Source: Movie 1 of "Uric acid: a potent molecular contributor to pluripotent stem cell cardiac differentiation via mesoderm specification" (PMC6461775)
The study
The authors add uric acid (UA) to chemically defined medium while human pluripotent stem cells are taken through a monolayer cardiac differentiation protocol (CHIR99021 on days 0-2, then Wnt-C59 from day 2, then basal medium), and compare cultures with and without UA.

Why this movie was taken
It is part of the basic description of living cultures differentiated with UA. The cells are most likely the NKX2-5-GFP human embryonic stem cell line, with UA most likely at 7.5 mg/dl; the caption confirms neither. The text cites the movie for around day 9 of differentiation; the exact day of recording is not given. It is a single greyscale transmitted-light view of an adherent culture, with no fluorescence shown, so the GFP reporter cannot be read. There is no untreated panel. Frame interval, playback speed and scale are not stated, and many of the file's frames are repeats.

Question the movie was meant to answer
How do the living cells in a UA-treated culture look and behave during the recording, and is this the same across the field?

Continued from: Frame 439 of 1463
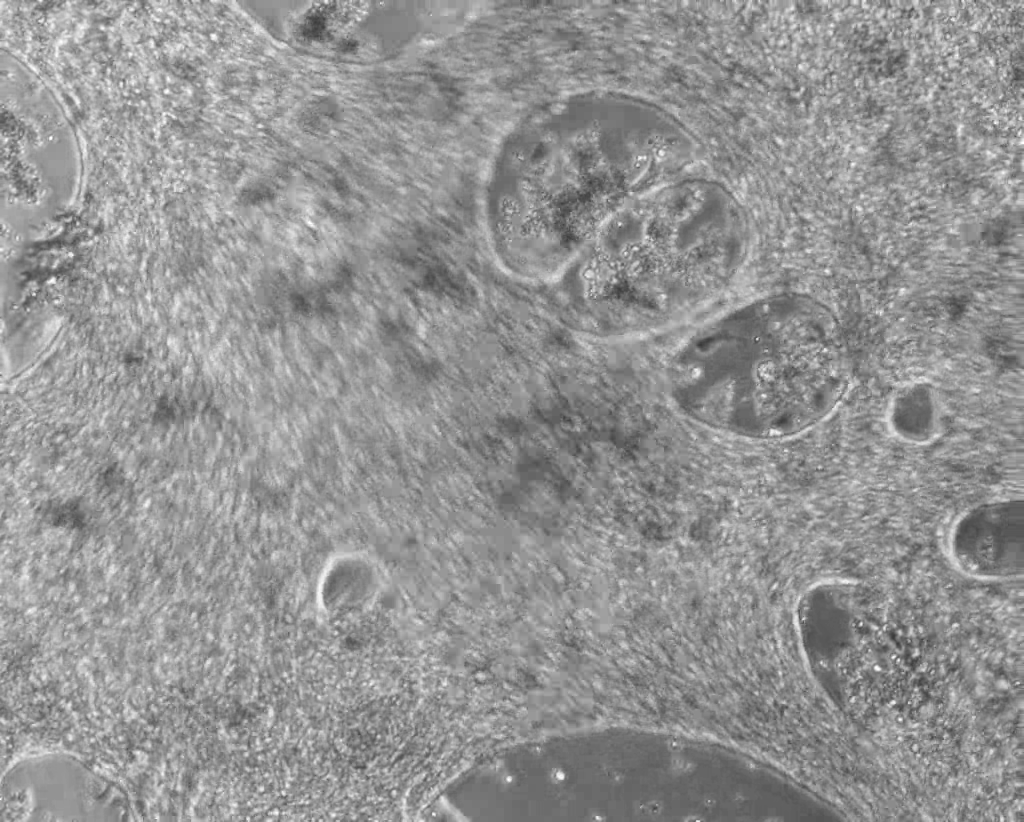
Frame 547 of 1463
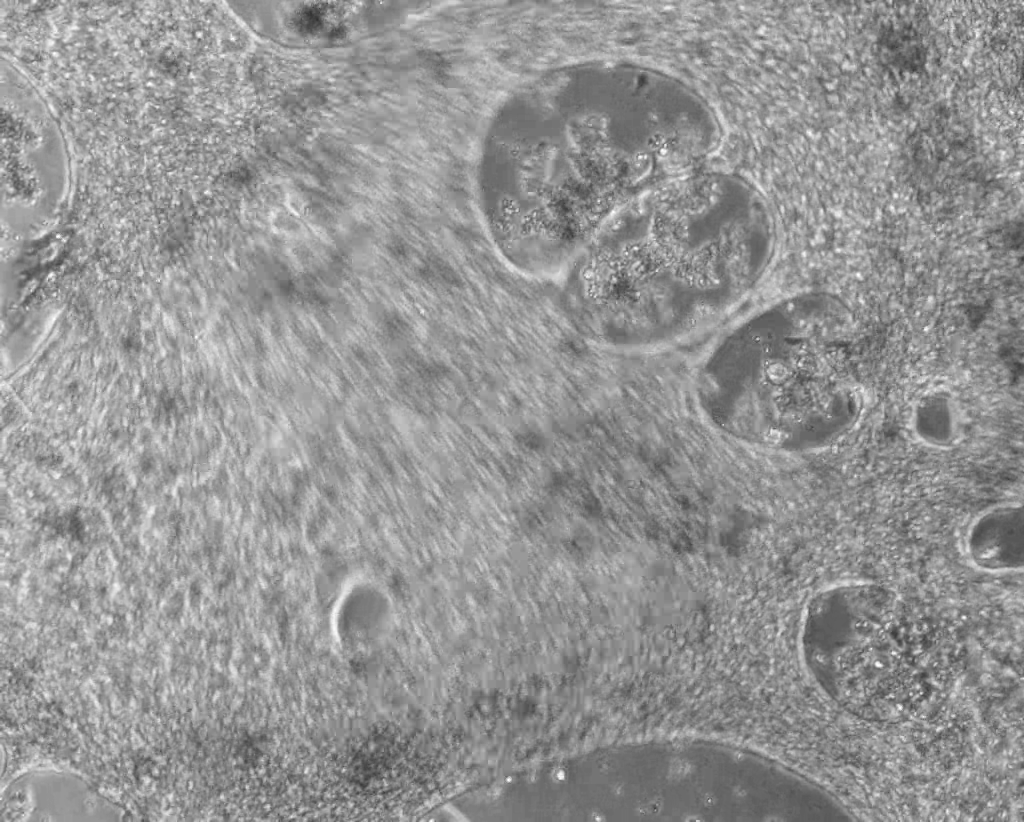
The cardiomyocyte sheet still beats as one coordinated tissue, and its resting architecture is unchanged: gap outlines return each cycle, trapped debris stays in place, and beats recur about every 14 to 15 frames, much as at the start. Excitation, shortening and recovery evidently still complete each cycle, within the limits set by repeated frames.

The centre is now about halfway through its journey toward the upper left. Cells beside the paired gaps are smeared as they slide up and left, spread apart by the pull, while the right-periphery gaps have moved back outward. This stroke began in the upper-left tissue, where cells were already moving while the centre was still sharp and at rest; now that upper-left tissue is nearly still and crowded. The left-edge rim also retreated before the centre moved. Both strengthen the case for activation entering at or beyond that side, probably through gap junctions, although recoil of tissue stretched by the late right-side pull could start the leftward motion without any local excitation.

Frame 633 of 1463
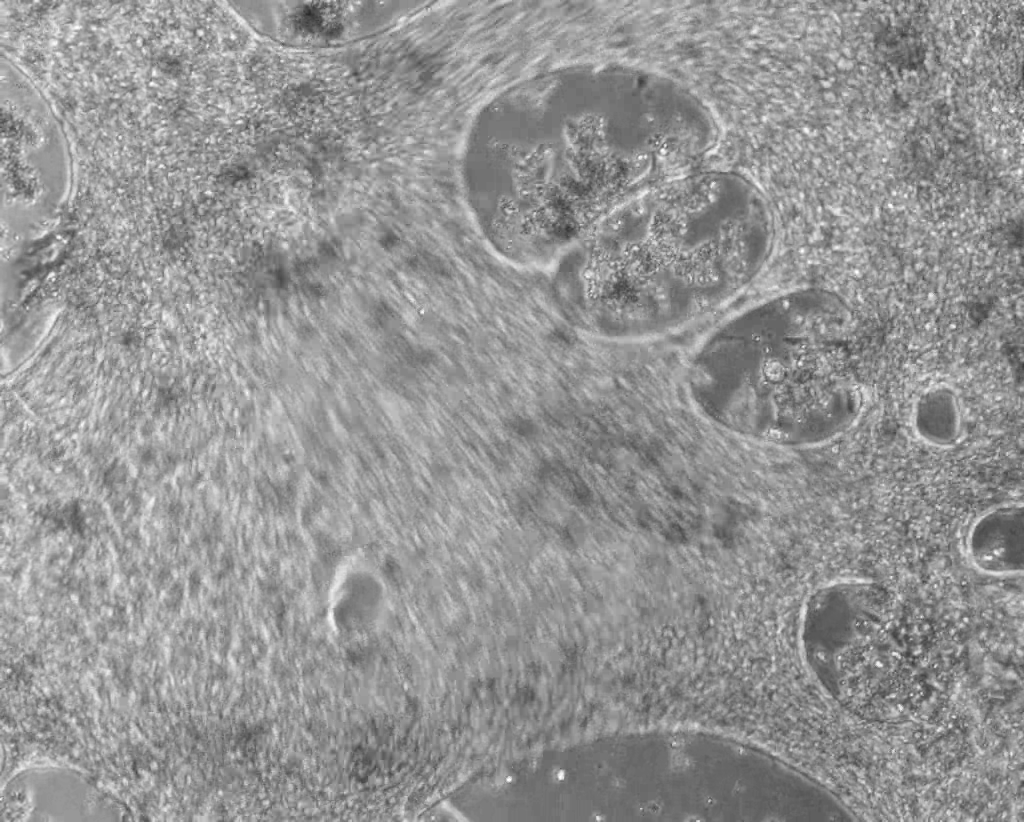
The centre is now late in its journey, and the motion shows where tissue is gathering. Cells below and right of the upper-left tissue are smeared as they slide up and left, those farther down move almost straight up, and those above the paired gaps slide down and left. The small round gap is stretched toward a slit, the bottom gap's rim rises, and the paired gaps' left rim advances outward. The streams converge on sharply granular upper-left tissue whose cells are crowded together, so cells there probably shorten and haul in neighbours, which lengthen under the load.

A convergence point moves least anyway, so sharpness alone does not prove early activation. The crowding is better evidence: it starts toward the upper-left corner, before the tissue nearer the paired gaps, and reaches the centre and lower tissue afterwards. That fits a contraction wave entering from at or beyond that corner, so its source may lie outside the view. Beat spacing and resting gap outlines are essentially unchanged, so the coordinated rhythm persists, now for about 43 beats.

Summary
The living sheet behaves as a mechanically coupled, probably cardiomyocyte-rich tissue. Its spontaneous rhythm suggests repeated excitation, calcium-triggered sarcomere shortening and relaxation, although voltage, calcium and cell identity are not shown. Within each beat, local shortening does not occur everywhere at once but passes across the field as a wave. It begins toward the upper left, reaches the centre while the first region is already relaxing, then passes through the paired gaps and lower tissue, and ends at the right and bottom periphery as the upper left starts the next beat (frames 1-15). Tissue ahead of the wave is stretched by tissue that is shortening. The same order recurred through the file, and the lags between regions stayed essentially fixed. There are about 43 beats by frame 633 and about 99 by the last frame, roughly one every 15 frames (local averages 14 to 16), with no long pause and no general decline in amplitude. The most mobile central cells travel about 7% of the field's width; debris in the gaps moves far less, so tissue slides over a stationary dish. Resting outlines return each cycle without visible tearing. Repeated frames and unknown playback speed mean these counts give neither true rate nor endurance. Only about five distinct images seem to cover each beat, so wave direction and speed assume that no faster motion was missed between them.

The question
The movie answers this partly. Clearly, the living culture is a dense sheet with smooth-rimmed gaps, and it beats spontaneously and repeatedly to the end of the file. Behaviour is not the same across the field: all parts share one rhythm, but the upper left leads, the centre moves most, and the right and bottom periphery shorten nearly a whole cycle later. The gaps at the left edge move little, yet tissue beside the upper one is among the first to shorten; their late inward shift is probably passive. Motion does not prove contraction, so the proportion of beating cardiomyocytes remains unknown. One view cannot represent the whole dish. Without an untreated panel, nothing here can be credited to uric acid.

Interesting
1. The contraction wave takes about nine-tenths of a beat to cross the field, so some region is always shortening. This could mean slow conduction from a pacemaker beyond the upper left, a re-entrant wave that circulates partly outside the view, or delayed mechanical dragging. The lag is well supported; its cause is uncertain. Spontaneous re-entry occurs in neonatal rat cardiomyocyte monolayers (PMC4452796), but in human stem cell-derived sheets contraction can start at several sites although excitation spreads from one (PMC7511828), so motion is not a direct map of excitation. Voltage or calcium mapping over a wider view, with and without blebbistatin to stop contraction, would separate these; a gap-junction blocker would test coupling.

2. Motion converges on the upper-left tissue (frame 633), where cells crowd together by roughly a fifth in area and a tiny opening flattens. The small gap below the centre also narrows at that time, but by being stretched along the pull. The upper-left tissue probably shortens actively and may be richer in cardiomyocytes or better anchored. I am moderately confident. NKX2-5-GFP imaging and troponin staining of the same field, compared with a strain map, would test it.

3. The gap rims deform every beat yet recover (frames 11, 439, kymograph). They may be tension-bearing edges with elastic attachments. Recovery is clear; the structure is a guess. Actin, collagen and vinculin staining, traction microscopy and laser cuts at rims would test it.

